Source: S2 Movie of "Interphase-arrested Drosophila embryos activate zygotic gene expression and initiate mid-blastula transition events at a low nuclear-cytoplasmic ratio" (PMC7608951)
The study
The authors block the early nuclear cycles of living Drosophila embryos by injecting double-stranded RNA against the three mitotic cyclins (A, B and B3), so that the number of nuclei stops rising before the mid-blastula transition, and test what this does to zygotic transcription and development.

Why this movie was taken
It follows transcription of one gene, knirps (kni), live in an injected embryo arrested in cycle 12; S1 Movie is the control. Mothers supply MCP-GFP and fathers the kni BAC>MS2 reporter. MCP-GFP (green) binds MS2 sequences in new RNA, so a green dot inside a nucleus marks ongoing reporter transcription. Nuclei are red: the figure legend says mCherry-PCNA, the methods list Histone-RFP. Single panel. The printed clock is in minutes, 000' to 156', over 53 frames (about 3 min apart if evenly spaced); filming starts before the arrest, and clock zero differs from that of the paper's figure. Embryo orientation and scale are not stated for the movie.

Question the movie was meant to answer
When and where is the kni reporter transcribed in an embryo whose nuclear cycles are blocked?

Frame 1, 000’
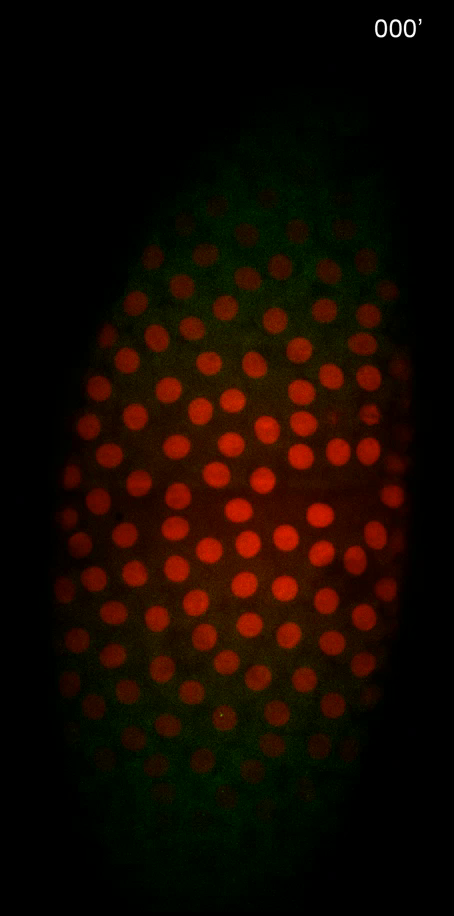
This is a syncytial *Drosophila* embryo, in which nuclei share one cytoplasm and normally divide almost synchronously every 10 minutes or so, slowing towards the mid-blastula transition after cycle 13. Maternal cyclins A, B and B3 drive Cdk1 and mitosis. The injected RNA should deplete them, so that the nuclei eventually stop in interphase while development time runs on. The gap gene *kni* reads positional cues: in normal embryos, maternal Bicoid and Caudal activate it, while Hunchback and other gap proteins confine it mainly to a posterior band and an anterior domain. The movie can therefore test whether its timing and pattern require the full number of divisions.

The embryo is now an early blastoderm, its nuclei already at the cortex. About a hundred widely spaced nuclei are visible on this face, as many as the control embryo shows three divisions before its cycle 14, so this is probably cycle 11. They are round and evenly labelled, so nearly all are in interphase; one or two small, faint ones near one side may be leaving the cortex or lying out of focus. MCP-GFP is mostly diffuse, as expected of coat protein with little MS2 RNA to bind. A single nucleus towards one pole carries a faint dot, possibly the first reporter transcription, but there is no spatial pattern yet.

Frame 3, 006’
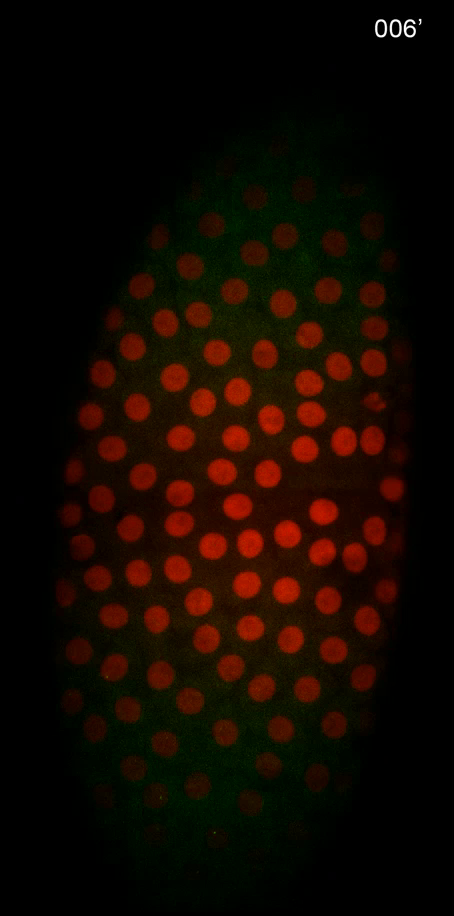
The nuclei stay in interphase, and reporter transcription begins to appear sporadically towards one pole. The nucleus with the dot at 000' keeps it at 003' but shows none by 006', while two or three other nuclei near that pole now carry faint dots. This fits individual *kni* loci starting and stopping independently, although a faint dot could also drift out of focus. Their clustering hints at regional activators, but there are too few for a domain, and which pole this is remains unknown.

No nucleus condenses or divides, so the count barely changes. Six minutes without mitosis is still compatible with a normal early interphase and does not show arrest. Nuclei nearer the poles shift poleward while central ones hardly move, probably carried by cortical or cytoplasmic flow.

At one side, the fainter of the two abnormal nuclei is lost from view by 003'. The other remains but becomes ragged, suggesting a defective nucleus, perhaps destined to leave the cortex.

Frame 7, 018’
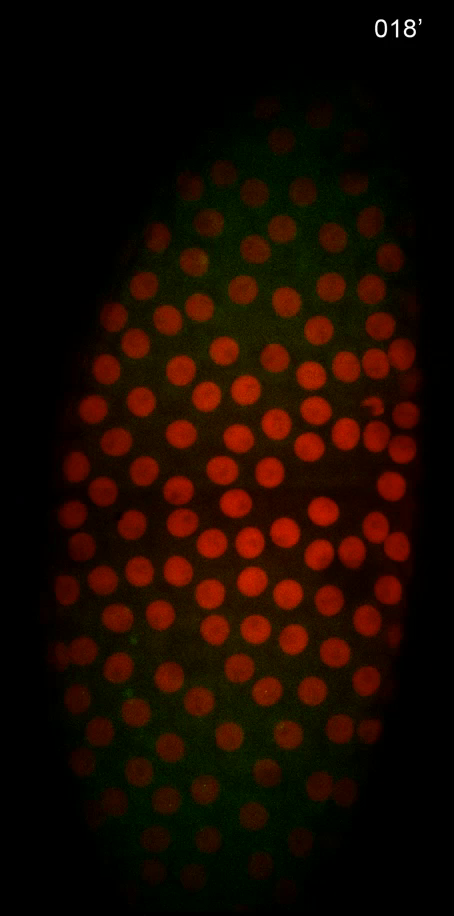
The nuclei remain in one long interphase, and their cycle now looks abnormally slow. None condenses or divides through 018', longer than a whole cycle 10 to 12 normally takes near 25 °C. This is what cyclin depletion should do: Cdk1 activity probably rises too slowly to trigger mitosis. It need not be the final arrest, since a delayed division remains possible. More nuclei appear along the flanks and poles from 015', but without any division, so they were probably brought into view by a focus or position change.

*kni* transcription stays sparse despite the extra time, but it is not purely fleeting. One nucleus toward the same pole keeps its MCP-GFP dot at every time point from 006' to 015', and a second, nearer that pole, from 009' to 015'. Polymerases are probably being loaded repeatedly on these two loci, and without mitosis nothing aborts the transcripts. Both dots are lost by 018', when only a few other nuclei carry weak ones, so single loci can sustain activity but there is no stable domain; activators may still be limiting. Brighter MCP-GFP patches between nuclei are not transcription sites.

The ragged nucleus nearly vanishes at 012', then returns crescent-shaped. It is still near the cortex, so its disappearance was not loss, though its shape still suggests damage.

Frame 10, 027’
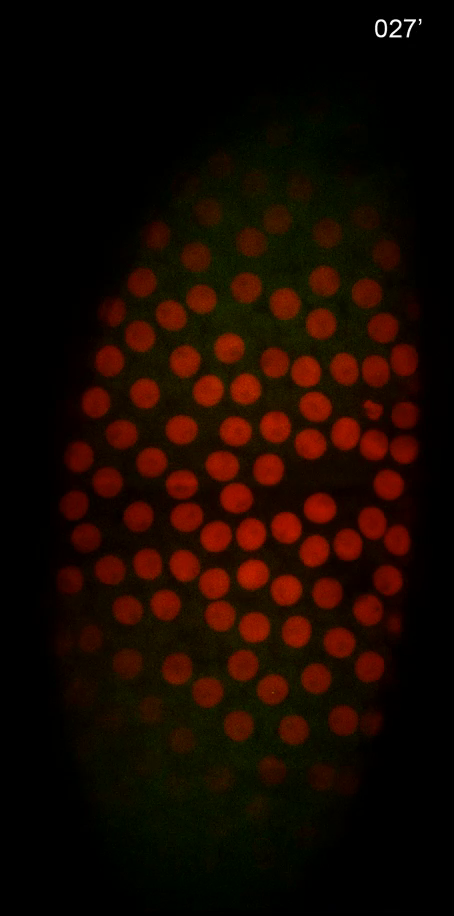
Most nuclei are still in the same long interphase at 027', well beyond the normal length of cycles 10 to 12, which strengthens the case that too little cyclin-Cdk1 activity has been available to enter mitosis. That may now be changing. Nuclei toward both poles, and most of all near the more active one, lose their marker between 024' and 027', while the cytoplasm around the most active pole gains a little. This fits nuclear envelopes opening at the start of mitosis, although a shift out of focus could dim nuclei too.

Another *kni* locus shows sustained transcription: a nucleus between the middle and the more active pole keeps its MCP-GFP dot at every time point from 018' to 027', strongest at 024'. As with the two earlier persistent loci, polymerases are probably being loaded repeatedly. Its neighbours show at most faint, brief dots, so activation remains patchy.

The nuclei nearest that pole show no dots at 027'. If they are entering mitosis, this is expected, because mitosis aborts nascent transcripts; it is not evidence of *kni* regulation. The ragged nucleus persists as a clumped remnant.

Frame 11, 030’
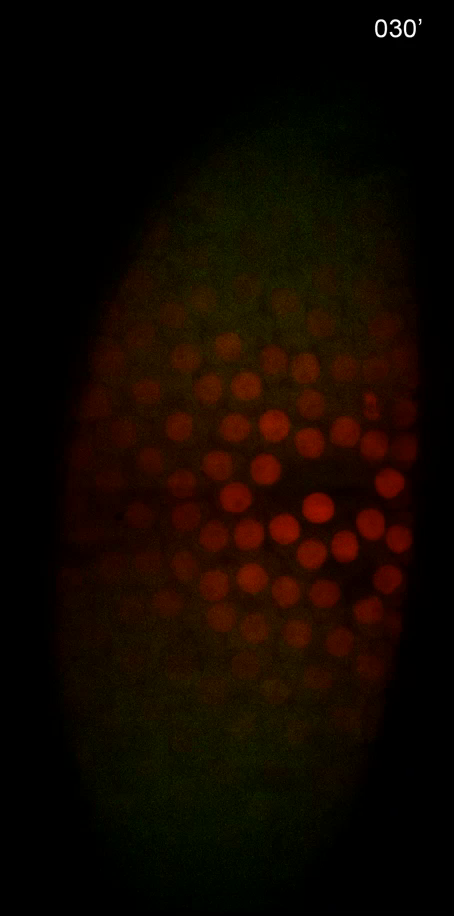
The nuclei are probably entering mitosis at last. They lose their marker toward both poles and along one flank, while a patch near the other flank, the middle's last, stays bright. As the nuclei fade, the cytoplasm around them gains signal, by roughly a fifth to a half compared with 024'. Simple loss of focus would not brighten the cytoplasm, so the marker is more likely leaking out of nuclei whose envelopes are opening. PCNA would do this; histone would stay on condensing chromosomes. The fading nuclei keep round outlines and show no condensed chromosomes or daughters, as expected if the marker is not chromatin-bound, though some change of focus is not excluded.

The graded order suggests a mitotic wave, with Cdk1 reaching its threshold first near the poles and later toward the middle. In normal blastoderms divisions also run in waves from the poles [PMC3616919]. The interphase has therefore lasted at least 27 minutes, delayed but apparently not arrested.

No MCP-GFP dot is resolved. The locus that was active from 018' to 027' is silent as its nucleus loses the marker, in keeping with mitotic entry. The ragged nucleus persists as a clump, apparently in two pieces, consistent with continued degeneration.

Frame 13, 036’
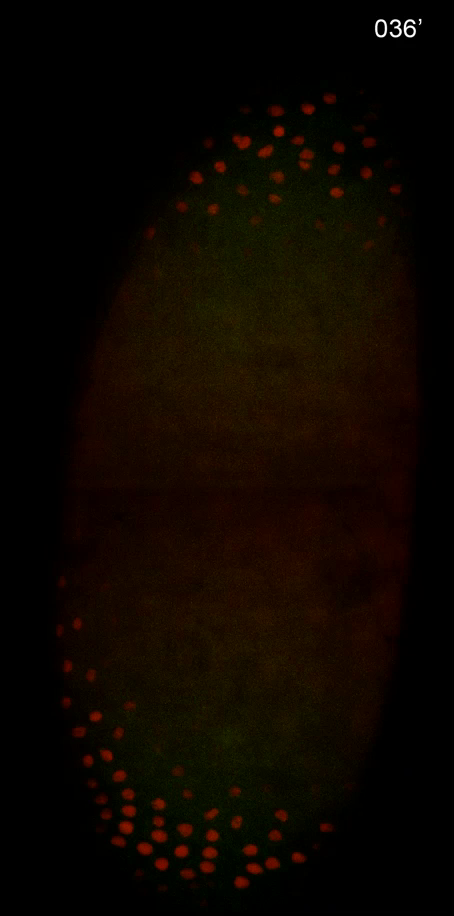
The nuclei have divided: a mitotic wave has swept from both poles toward the middle. The nuclear marker is almost gone everywhere by 033', while a diffuse signal remains in the cytoplasm. A few small, bright nuclei have already returned at the more active pole at 033', and by 036' closely spaced ones, some apparently paired, occupy both poles and part of one flank. PCNA would behave this way, leaving nuclei when their envelopes open and being re-imported into daughters; histone would stay on condensed chromosomes. The middle, last to lose the marker, has not regained it, so it is probably still in mitosis.

Cyclin depletion had therefore delayed division but not yet stopped it: enough Cdk1 activity built up after at least 27 minutes of interphase. Cdk1 activation probably spread from both poles.

No *kni* locus shows an MCP-GFP dot, as expected because mitosis aborts transcription.

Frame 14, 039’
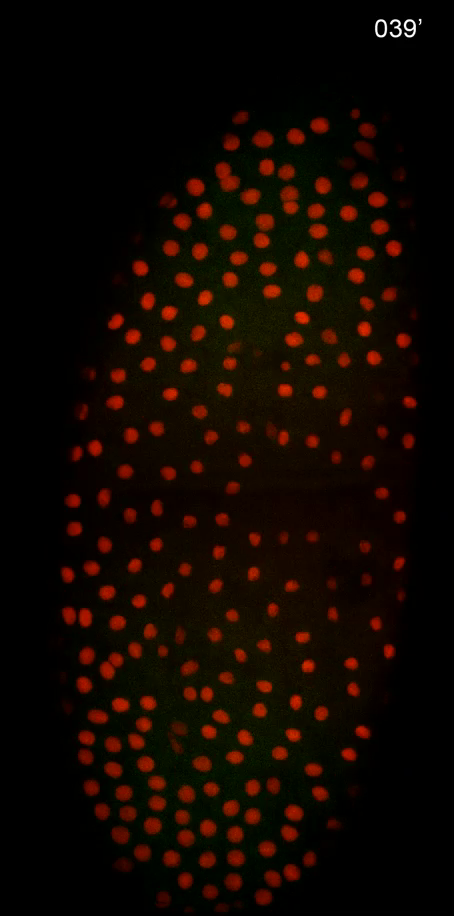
The nuclei complete the delayed mitosis and enter a new interphase across the whole embryo. By 039' the middle, empty of nuclei at 036', is filled with labelled daughters, smaller than those near the poles, where nuclei have become rounder and larger. This gradient fits mitotic exit running from poles to middle: polar daughters reformed their envelopes first and have had longer to import protein and swell. The loss and rapid return of the marker in round nuclei suits PCNA better than histone.

Roughly twice as many nuclei are visible as at the start, consistent with one division, so the remaining cyclin was enough for chromosome segregation in most nuclei. It was perhaps not flawless: a few nuclei are faint, undersized or misshapen, and some neighbours nearly touch. These could be missegregated products, or simply late or out-of-focus daughters.

No MCP-GFP dot is visible yet, as expected so early in interphase, when *kni* must restart transcription. Whether this cycle is the final arrest remains open.

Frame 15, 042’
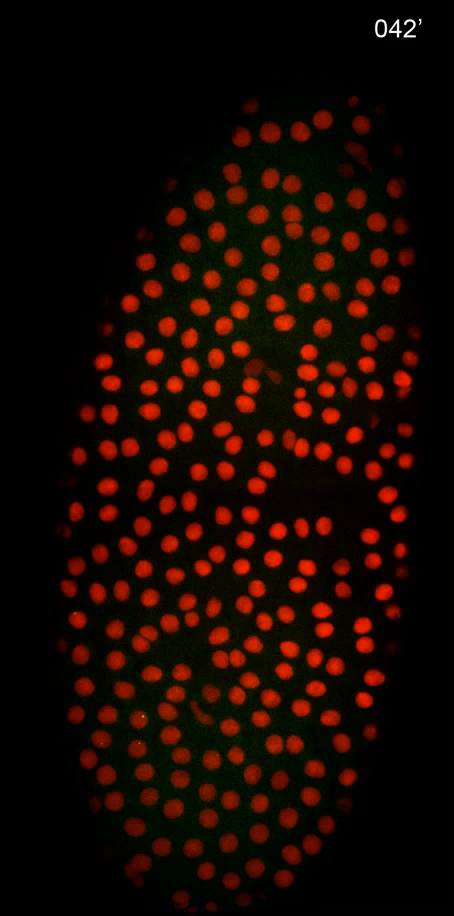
The daughters are now in interphase throughout the embryo, and *kni* transcription is restarting in a few of them. The middle nuclei, small at 039', have become round and bright and nearly match the polar ones in size. They have therefore caught up in nuclear import and swelling, as expected if the earlier size gradient came only from the timing of the mitotic wave.

Bright MCP-GFP dots mark a nucleus between the middle and one pole and another on the same flank, with perhaps one or two weaker ones nearby. These are the first loci detected after mitosis. The activators can evidently re-engage the reporter within minutes of nuclear reassembly, but two or three nuclei do not yet make a domain.

Some division products stay abnormal: one round nucleus remains much smaller than its neighbours, and several faint ones are elongated or seem joined by a thin bridge. Because they have not caught up, faulty segregation, perhaps from low cyclin, is now likelier than mere delay, though some could be sinking from the cortex.

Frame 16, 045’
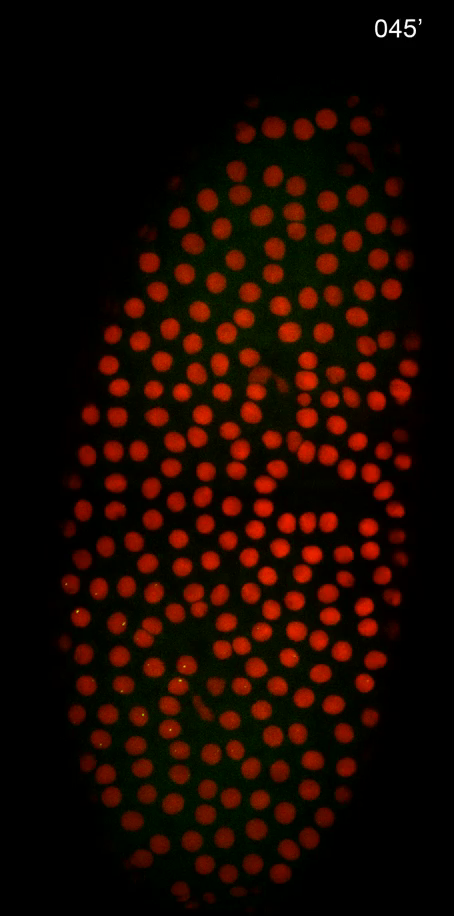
The *kni* reporter is switching on as a regional domain, the first in this embryo. At 042' only two or three loci were clearly active, but by 045' well over a dozen nuclei between the middle and one pole carry MCP-GFP dots. They are brightest and densest toward one flank, with weaker dots reaching across to the other. The cap of that pole and the whole opposite half stay dark although their nuclei are in focus, so the pattern probably reflects positional cues. The position suits the normal posterior *kni* band if that pole is posterior, which the movie does not establish.

Activation across many loci within 3 minutes contrasts with the sporadic firing of the previous, much longer interphase. Time within a cycle is therefore not the only limit; developmental age, activator levels or the extra division could each contribute.

The nuclei also keep swelling and rounding, with no sign of mitosis. Several undersized or faint ones persist, supporting faulty division.

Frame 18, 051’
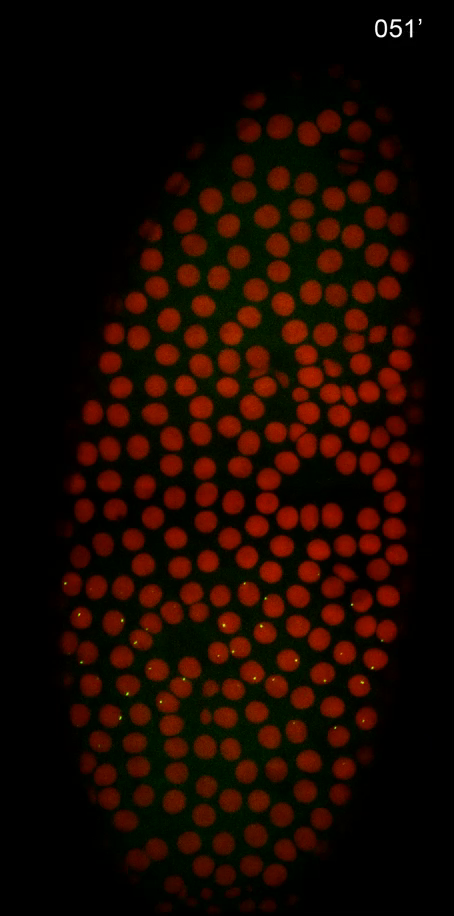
The *kni* domain is consolidating into a transverse band that crosses the embryo from flank to flank. At 045' the brightest MCP-GFP dots favoured one flank. By 051' about thirty nuclei carry dots across the full width, many of them brighter, probably as more polymerases load onto each reporter. Most active nuclei show a single dot, as expected for one paternal copy.

The margins are less stable than the core: isolated dots toward the middle and toward the nearer pole at 048' are gone by 051', although nuclei there remain in focus. This could be early boundary refinement by repressors, or intermittent firing where activator is low. The far half stays silent, so the band reads position, and its place still fits posterior *kni*.

The nuclei keep swelling while PCNA or histone signal dims, perhaps by dilution, without condensing. This interphase is still too short to prove arrest. Undersized nuclei persist, and the nucleus-free gap in the middle does not refill.

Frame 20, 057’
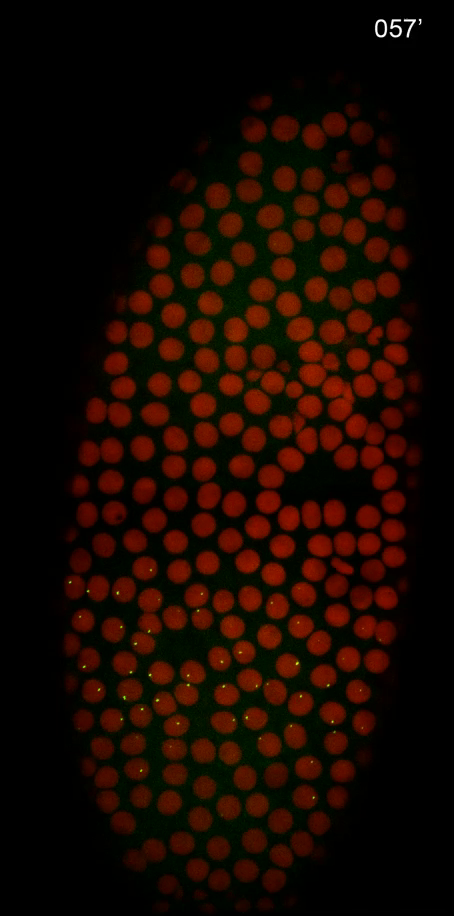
The *kni* band is filling in rather than narrowing. About thirty nuclei were active at 051', but some forty or more carry MCP-GFP dots by 057', mostly in the band's core. Activators are probably recruiting the remaining loci one by one, each at its own moment. The margin toward the middle holds its place, while two nuclei between the band and the nearer pole fire at both 054' and 057'. Intermittent firing at low activator therefore explains the earlier flickering on that side better than repressive refinement does. A single dot in the far half at 054' is gone by 057'.

Defective division products are being cleared from the cortex near the middle: a round nucleus at 051' turns ragged by 054' and is barely visible at 057', while others shrink or become lobed. In other fly embryos, damaged nuclei sink into the yolk, which is probable here.

No healthy nucleus condenses, but this interphase is still shorter than the delayed previous one.

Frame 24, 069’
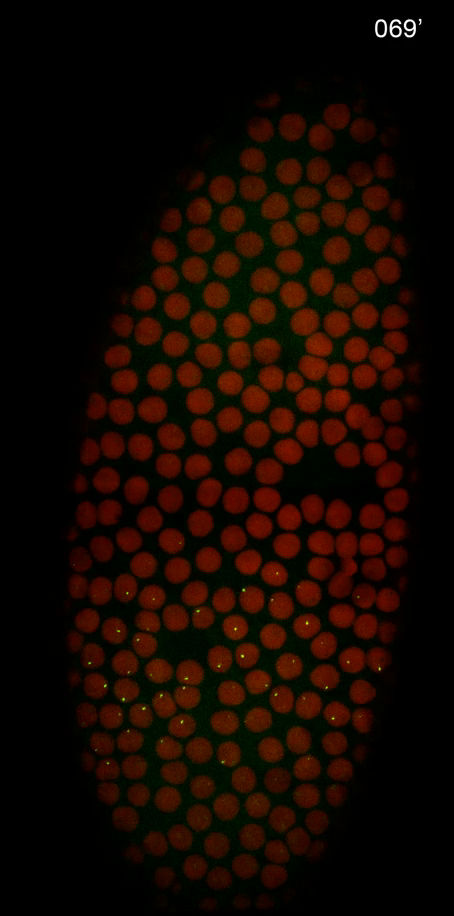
The *kni* band has reached a steady state in which its place is fixed but its active loci keep changing. It still crosses the embryo from flank to flank with some forty MCP-GFP dots at 069', no more than at 057', so recruitment has levelled off. Dots come and go at both margins, and single far-half dots flicker at 060' to 066' without founding a second domain. Stable positional input probably sets each nucleus's chance of firing, while its promoter bursts on and off.

Clearance of faulty division products is nearly finished near the middle: lobed and fragmented nuclei present at 057' fade at 060' and are mostly gone by 063', probably into the yolk. One small round nucleus persists, so small size alone does not doom a nucleus. Near the nucleus-free gap, another nucleus dims and deforms.

Healthy nuclei remain in interphase about 30 minutes after reassembly, now at least matching the filmed part of the previous one. Arrest is likelier, but that cycle did eventually divide.

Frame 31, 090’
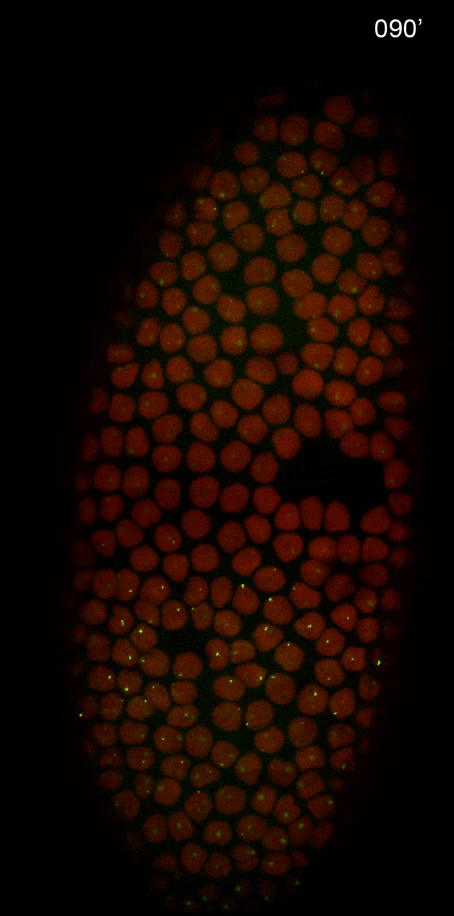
The nuclei have now stayed in interphase about 50 minutes since reassembly, with no condensation or division, far past the delay that preceded the last mitosis. Too little cyclin probably remains to drive Cdk1, so this looks like the lasting arrest.

The *kni* band holds its place for all 21 minutes with about fifty sharp loci that keep changing. Without further mitoses, positional inputs evidently sustain transcription.

From about 072' to 078', weaker MCP-GFP spots, nearly twice as wide as *kni* dots, appear in nuclei of both halves and become widespread by 090'. The control embryo develops the same spots, so they are not an effect of arrest. They suggest coat protein gathering in a nuclear body, perhaps the nucleolus. The middle shows few, but MCP-GFP is detected about half as well there in both embryos. A few sharper far-half dots could be real transcription.

Beyond the cap on the band's side lies a cluster of small round nuclei, about two thirds as wide as their neighbours: probably pole cells, which would make this pole posterior and the band the posterior *kni* domain. They too carry broad spots, although pole cells normally repress Pol II transcription [PMC3484670]; this favours a nuclear body.

Somatic nuclei hardly enlarge now, but crowd and become angular. The dim nucleus beside the gap has faded from view, probably by sinking.

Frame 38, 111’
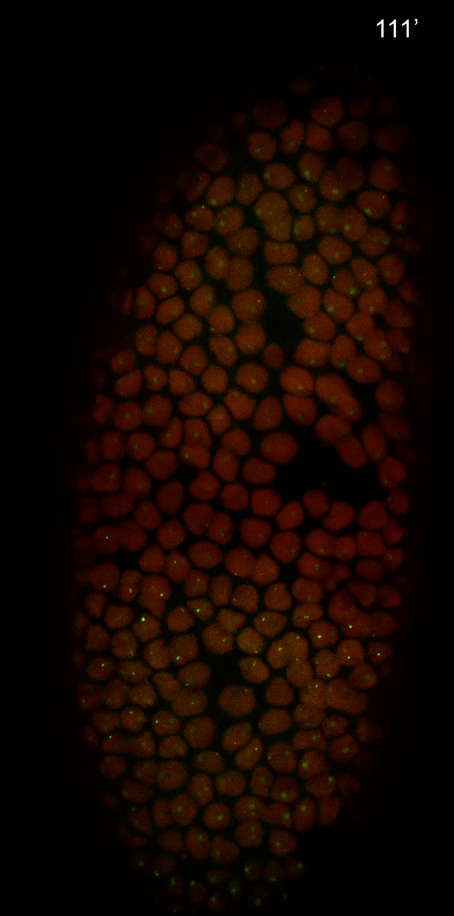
The nuclei remain in interphase about 70 minutes after reassembly, none condensing or dividing, which strengthens the case for lasting arrest. What changes is their arrangement. From about 102', nuclei in the *kni* band and the far half press together, become angular or elongated, and by 105' to 111' some form clusters with overlapping outlines. Empty cortex widens in both regions, while flank nuclei stretch and move beside the original gap. Nuclei are being displaced, probably by cortical contraction or attempted cellularization, though no membrane marker shows this. The merged outlines could be fusion, but overlap at different depths is likelier.

The *kni* band keeps its position, with changing bright loci through 108', but its MCP-GFP dots look fewer and weaker at 111'. This may be the start of decline, or blurring as nuclei shift in depth. The middle stays largely silent. Broad polar spots persist, still more like nuclear bodies, and the sparse sharp dots toward the far pole have not become a clear second domain.

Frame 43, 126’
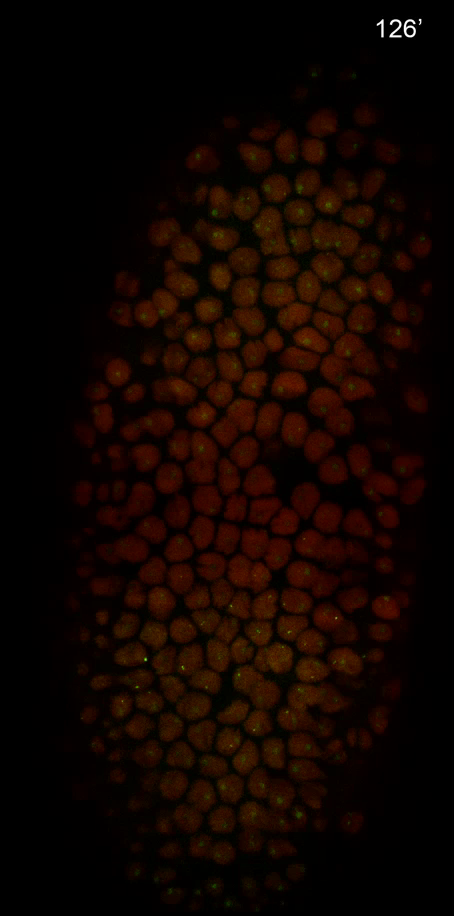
The arrested embryo is now rearranging its cortex instead of dividing, about 87 minutes after its nuclei reassembled. Nuclei converge from both sides of the far-half clearing and nearly close it by 123', while the original gap and the clearing in the *kni* band narrow. Central nuclei end up tightly packed and angular, and gaps open between flank nuclei. This opposite change suggests directed contraction toward the midline of the visible face, perhaps cellularization or an early gastrulation-like movement. Neither membranes nor myosin are labelled, so the force is a guess. The small nucleus beside the far-half clearing is carried along intact.

The *kni* band keeps its place but is weakening: many sharp MCP-GFP dots remain at 114' and 117', but few bright ones at 126'. Band nuclei are still in view, so reduced transcription is likely, though depth changes could contribute. Broad spots persist across the far half, as nuclear bodies would, without a sharp second *kni* domain.

